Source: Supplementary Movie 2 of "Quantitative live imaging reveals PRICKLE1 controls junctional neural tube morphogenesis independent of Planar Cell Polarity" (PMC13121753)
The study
The authors use live imaging, cell tracking and targeted perturbations in transgenic quail embryos to study the junctional zone, the region between primary and secondary neurulation, which lies caudal and lateral to Hensen's node and rostral to the primitive streak.

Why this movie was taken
It is part of the basic description of cell behaviour in the unperturbed junctional zone. TgT2(CAG:NLS-mCherry-IRES-GFP-CAAX) embryos were electroporated with H2B-miRFP670 to label scattered nuclei, imaged by confocal microscopy and tracked in Imaris. Only the tracks are drawn, with no fluorescence image; each line is the path of one labelled nucleus. Track colour gives displacement ("Displ"), dark red 0 to dark blue 60 µm, probably measured along the mediolateral axis; each track seems to keep one colour throughout. The pink triangle marks the node; the dashed line below it is unlabelled but is probably the embryonic midline, with caudal probably down. The printed clock runs from 7.5 to 180 min, apparently in 7.5 min steps. Scale bar 50 µm.

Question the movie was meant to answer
How far and in which direction do individual junctional zone cells move, and does this vary with their position?

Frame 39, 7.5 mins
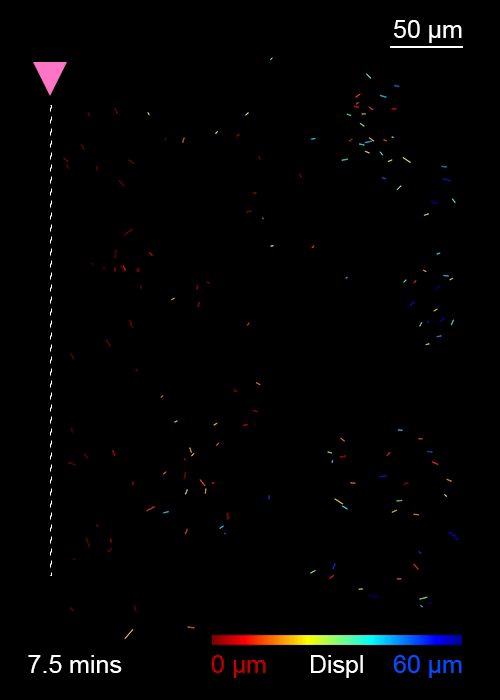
The junctional zone is the stretch of epiblast where the neural tube's two building programmes meet: rostrally a neural plate narrows and folds, while caudally cells first gather into a solid cord that later hollows out. In chick, cells ingress at this node-streak border (PMC11620743), and epiblast beside the primitive streak converges on the midline, faster farther caudally (PMC8260230). Convergence can come from cells intercalating, or from their being carried by the deforming sheet, and nuclear tracks alone cannot separate these.

The experiment asks how far each H2B-miRFP670-labelled nucleus travels, and whether this depends on its starting place beside or behind the node. Labelling is mosaic, so empty areas are unlabelled rather than cell-free.

In this first 7.5 min each nucleus moves only about 3-4 µm, but the headings are already sorted by position. Nearly all lateral cells step medially, whereas near-midline cells step caudally, many drifting slightly away from the midline. Intermediate cells mostly do some of both. One step is too little to show whether these headings will persist.

The displacement code apparently summarises each whole track, so it already previews the outcome: cells beside the presumed midline nearly all score close to zero, whereas lateral cells include many scoring 40-60 µm, mixed with low-scoring neighbours. This suggests a mediolateral gradient with considerable cell-to-cell variation.

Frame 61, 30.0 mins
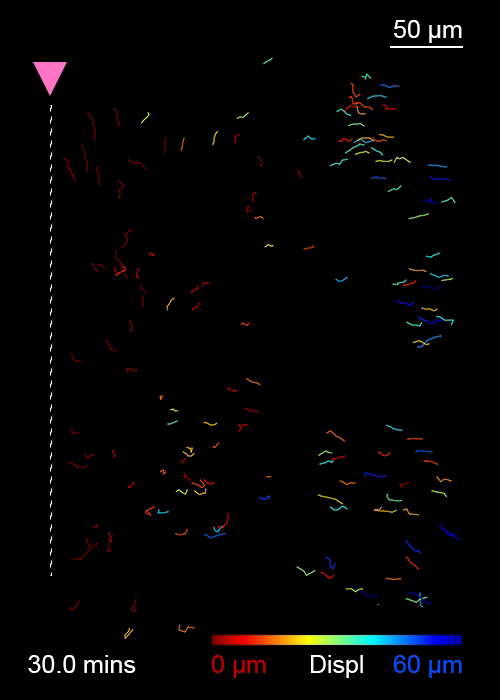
Lateral junctional zone cells are sustaining a shared drift toward the presumed midline. Beside and behind the node's level, their tracks now extend medially by roughly 8-13 µm, though with small zigzags and some obliqueness: several of the most caudal ones also head rostrally. This fits convergence of the caudal neural plate, with local jostling superimposed. Intercalation and carriage by the sheet both remain possible.

Cells close to the midline just behind the node behave differently, running almost straight caudally, some by nearly 20 µm, while edging a few micrometres away from the midline. In chick, epiblast beside the anterior streak likewise converges little and moves caudally at about the node's speed (PMC8260230), so these cells may be travelling with the regressing node, whose own movement is not shown. Farther caudally, near-midline paths are mostly shorter and more contorted.

Those long caudal paths still score near zero, which supports "Displ" as mediolateral displacement, so the gradient I described concerns convergence rather than total motility. Some low-scoring lateral cells have so far moved medially about as far as their high-scoring neighbours; they may later stall, reverse or simply be lost from tracking.

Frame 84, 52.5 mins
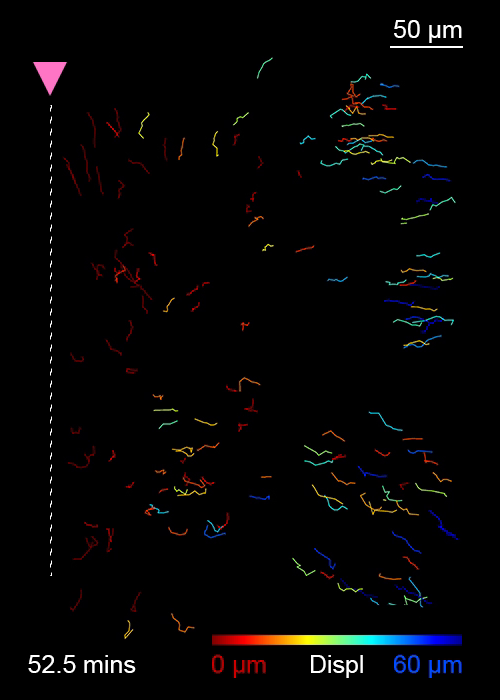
Junctional zone cells that can still be followed keep converging, a little more slowly. Lateral cells advance mostly 3-10 µm toward the presumed midline, typically 5-7 µm, or about 16 µm per hour against about 20 before; kept up for three hours, that would give nearly 50 µm. Their heading varies along the axis: cells level with the middle of the zone travel almost straight medially, and nearly all caudal-lateral cells now also move rostrally, by about 5 µm. Near the node's level, several more medial cells run caudally by 5-10 µm instead. Rostral and caudal cells thus approach each other along the axis, so the tracked field is crowding rather than lengthening. Flow past a regressing node could add to these headings, but a drifting reference frame could not make cells approach one another. Mid-distance caudal cells keep moving medially by about 5 µm.

Many low-scoring tracks, lateral as well as near-midline, have not grown at all. Loss is heaviest medially: only about 10 of 27 near-midline nuclei tracked from the start are still followed, against about 57 of 77 lateral ones. Live nuclei usually jitter, so these tracks have probably ended, through ingress, division, loss of focus or tracking failure. Short tracking may therefore explain part of the lateral cell-to-cell variation I described, and low scores need not mean slow cells.

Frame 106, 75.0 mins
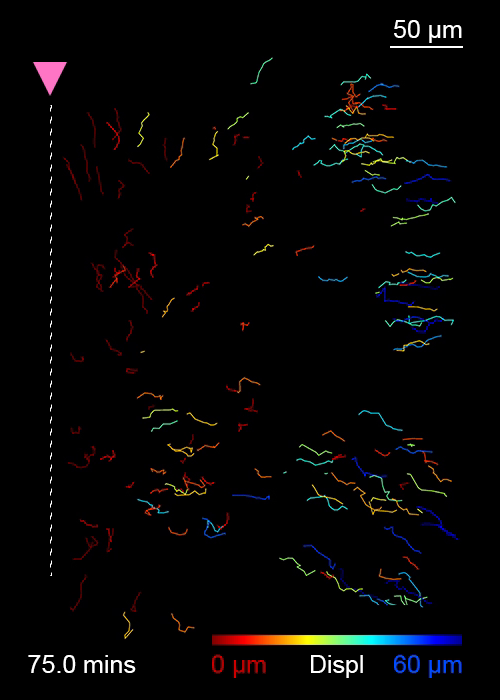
Junctional zone cells keep converging on the presumed midline, most of those still followed advancing about 4–12 µm in 22.5 min. That is no clear slowdown, and some of the longest steps belong to caudal cells. Mid-distance caudal cells now advance about as far as many lateral ones, so medial movement is not confined to the lateral edge. Caudal-lateral paths still slant rostrally.

Near the node's level, several intermediate cells with modest scores first ran caudally and now bend medially, as expected if converging tissue also flows past a regressing node. Most of the long near-midline caudal paths have stopped growing, probably because tracking ended.

A few short tracks appear only now, probably from daughter nuclei or nuclei newly in focus, so late starts may also lower scores. One high-scoring lateral nucleus shifted about 10 µm rostrally in a single step, then resumed medial movement; cell rounding or division could do this, but so could a tracking mislink.

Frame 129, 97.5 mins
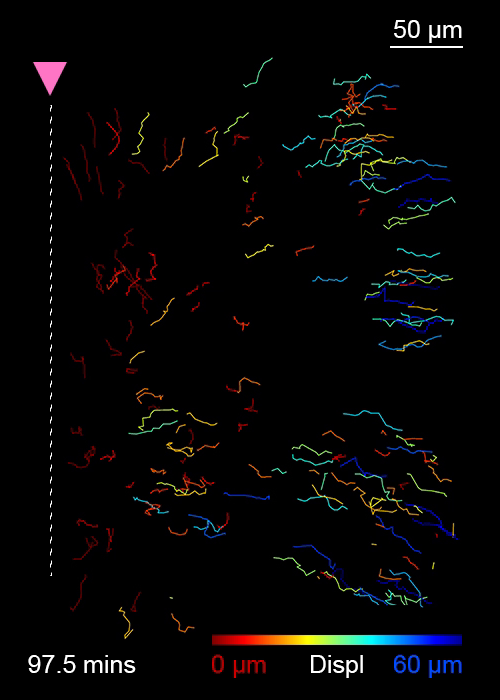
Junctional zone cells keep converging, but more slowly: most advance about 2-9 µm toward the presumed midline. Lateral cells beside the node and level with the middle of the zone now average about 12 µm per hour, down from about 15 in the previous interval. The largest advances are again caudal: one mid-distance cell moves about 15 µm medially, while cells level with the middle of the zone manage about 4-9 µm.

What changes is the heading of some cells. Several lateral cells near the node's level bend caudally by roughly 7-10 µm after moving medially, and intermediate cells there continue obliquely, both medially and caudally. A caudal component therefore extends farther from the midline than I described, consistent with tissue flowing past a regressing node, although local rearrangement could also turn individual cells. Caudal-lateral headings are also mixed: some cells still move rostrally, but at least one high-scoring cell now turns caudally.

Near the midline, most tracks remain unchanged, yet one newly extends about 10 µm caudally. More short tracks begin among caudal-lateral cells, too young to show whether those cells differ.

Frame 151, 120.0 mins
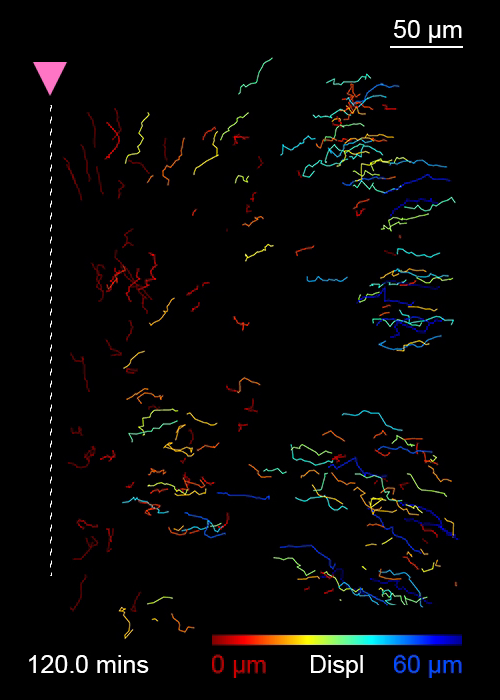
Junctional zone cells are still converging on the presumed midline, but their progress has become more uneven. Level with the middle of the zone, cells that advance gain only about 4 µm, and several high-scoring lateral tracks do not grow, probably because they ended. Ended tracks do not explain all of this: of 17 lateral cells beside the node or level with mid-zone that are followed through both hours, 15 converged more slowly in the second, about 12 against 17 µm per hour. Six caudal-lateral cells followed as long kept to about 17-19 µm per hour, so slowing depends on position. Caudal cells again move farthest, commonly 5-9 µm, with one mid-distance cell covering about 15 µm.

Late-starting cells, which I called too young to judge, now show that they can be fast: one caudal nucleus barely tracked at 97.5 min has since travelled about 16 µm medially. A modest score can therefore reflect a short record.

Near the node's level, intermediate cells continue obliquely, about 6-10 µm medially and caudally, as expected if convergence and flow past the node still combine. Several mid-distance caudal cells begin to add a slight caudal component. One lateral cell near the node's level instead hooks back laterally by about 8 µm, probably through local jostling or division, although a mislink is possible. Among near-midline cells, one still moves caudally by about 10 µm.

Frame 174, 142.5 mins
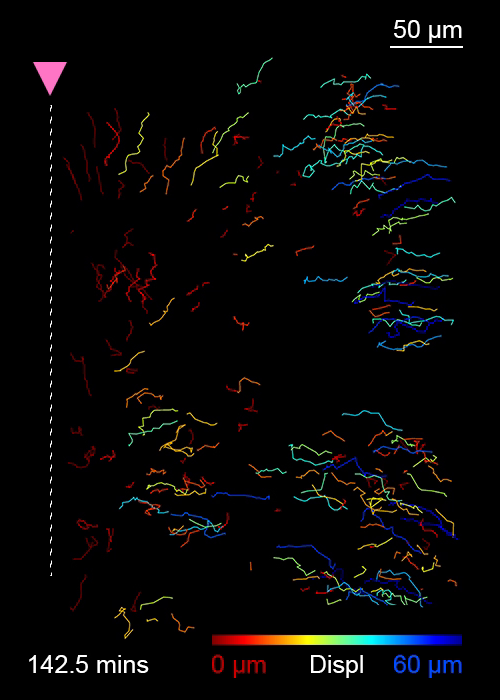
Junctional zone cells keep converging on the presumed midline, but with mostly shorter steps caudally. Lateral cells near the node's level gain about 2-8 µm, those level with the middle of the zone about 2-7 µm, and several leading caudal cells only 2-5 µm. The earlier caudal-lateral lead has therefore weakened: those cells fall to about 4 µm on average, close to the slower lateral cells farther rostrally. New tracks keep the caudal-lateral sample large, so this is probably real slowing there, although few near-node lateral tracks remain. Mid-distance caudal cells are the exception, three of them still advancing about 10-14 µm.

Intermediate cells near the node's level remain active: several move about 8-9 µm, mainly caudally with a medial component, while one farther out travels about 11 µm almost straight medially. Convergence and caudal flow thus still combine there, in proportions that differ between cells.

The lateral cell that hooked back has curled into a small loop, and a more rostral cell also makes a tight hook. Local jostling probably explains these detours better than uniform carriage by the sheet, though division or mislinks remain possible.

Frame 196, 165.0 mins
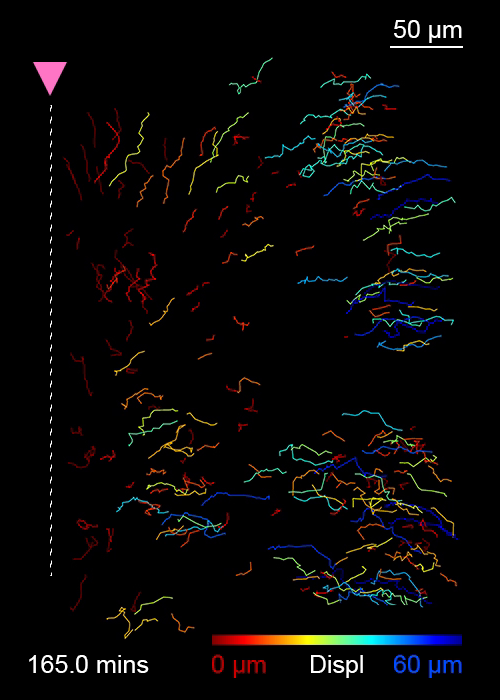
Junctional zone cells continue to converge, and mid-distance caudal cells now lead, most gaining about 6-11 µm medially. Caudal-lateral cells recover slightly from the dip I noted at 142.5 min. Level with the middle of the zone, lateral cells advance about 2-10 µm, typically 4 µm, so those cells hold the slower pace reached around 97.5-120 min rather than stopping.

What changes is the heading of the mid-distance caudal cells. The high-scoring cell that had travelled almost straight medially now bends about equally medially and caudally, and nearly all its tracked neighbours at mid-distance also gain a caudal component, of about 6 µm. Nearer the node's level, intermediate cells still run mainly caudally, by about 6-14 µm. Caudalward movement is thus no longer concentrated near the node. Tissue moving past a regressing node could do this, and so could local rearrangement; drift of the whole field is less likely, because lateral cells move caudally far less and one far-lateral caudal cell still slants rostrally.

One caudal nucleus turns sharply caudally, mostly in a single step of about 9 µm. Division or a mislink could explain this as well as local jostling.

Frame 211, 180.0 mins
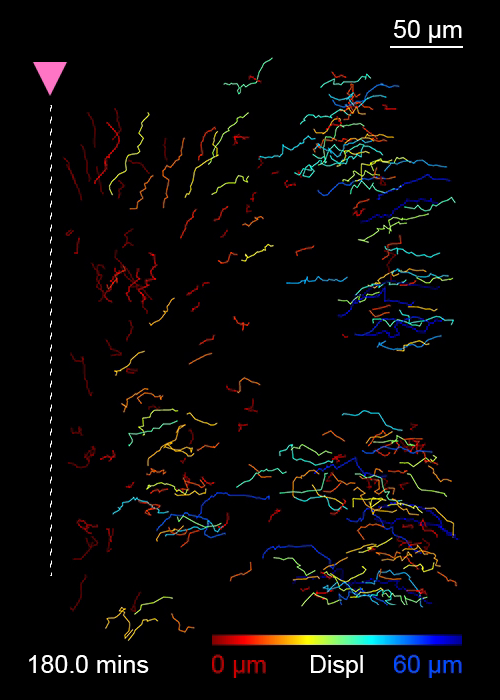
Junctional zone cells are still converging as recording ends, so this movie captures part of an ongoing process. Over these 15 min, lateral cells level with the middle of the zone advance about 3-8 µm toward the presumed midline, in line with earlier rates. Caudally, the turn strengthens: two high-scoring cells, one at mid-distance and one farther lateral, now move about 7-9 µm caudally but only about 4 µm medially. A neighbour still goes almost straight medially by about 6 µm, so rearrangement probably contributes alongside any flow past a regressing node. Intermediate cells near the node mostly continue caudally or obliquely, by about 3-6 µm.

Overall, movement does vary with position: lateral cells converge by up to about 60 µm, roughly 20 µm per hour, whereas near-midline cells show little convergence and, near the node, move caudally. Incomplete tracks make individual low scores unreliable, and the tracks cannot separate intercalation, sheet deformation and ingression.

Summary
The junctional zone narrows as lateral cells converge on the presumed midline, while cells beside and behind the node also move caudally. Lateral H2B-miRFP670-labelled nuclei drift medially from the first step and are still converging at 180 min; those followed throughout advance about 35-60 µm. Their pace is not constant. It starts near 20 µm per hour, falls to about 9-12 beside the node and at mid-zone by 97.5-120 min, and rises again in the last 15 min; caudal-lateral cells slow later. Near-midline cells just behind the node ran caudally instead, some by about 25 µm within 52.5 min. Intermediate cells there combined both movements, and from about 100 min mid-distance caudal cells also turned caudally, clearly so by 165 min.

Convergence is not matched by axial lengthening here. During the first hour near-node cells move caudally while caudal-lateral cells move rostrally, so the tracked field shortens by roughly 5% per hour as it narrows by about 9%; both ease later. Tissue crowded along both axes must thicken, lose cells by ingression, or both. In a companion transverse movie, the larger displacements, many of them ventral, cluster in the medial zone, which favours ingression. Convergence also seems to need PK1 (probably Prickle1): in a companion knockdown movie nearly all tracks score near zero. Hooks and crossing paths suggest local jostling too, but these tracks alone cannot show what drives the cells.

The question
The movie answers this largely: direction varies clearly with position, distance less reliably. Lateral cells head medially, nearly straight at mid-zone and often slanting rostrally farther caudally at first, whereas near-node medial cells head caudally. By 180 min some mid-distance caudal cells also reach about 40-50 µm medially, while near-midline cells show little medial displacement.

Low "Displ" does not mean immobile. The score matches net medial displacement, so caudal runs and movement away from the midline score near zero; two intermediate near-node cells scoring under 30 µm ran about 45-55 µm caudally. Many low-scoring tracks also stopped by 52.5 min or started late, exaggerating variation between neighbours. Reproducibility between embryos remains unanswered.

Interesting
Just behind the node, some near-midline cells run caudally and slightly away from the midline by 52.5 min, while intermediate cells later approach it. In chick, epiblast beside the anterior streak likewise converges little and follows the node caudally (PMC8260230). I am fairly sure of the paths, less of the cause, because the node is drawn as a fixed marker. Tracking relative to somites and the moving node would test this.

Farther caudally, about 100 µm behind the node, near-midline paths become contorted and crossing: net travel is about 0.6 of path length, against 0.9 just behind the node. This could mark stronger cell mixing or weaker epithelial order. I am moderately sure of the pattern, though few cells are labelled. Dense tracking of neighbours with membrane GFP, plus staining for junctions and basement membrane, would show whether cells exchange neighbours.

Only about 10 of 27 near-midline tracks present at the start survive at 52.5 min, against about 57 of 77 lateral ones. Preferential ingression is plausible, and lost tracks have been used to map it in chick (PMC8260230), but division, focus loss and tracking failure are also open. Following the same nuclei in depth with an apical marker would separate these.

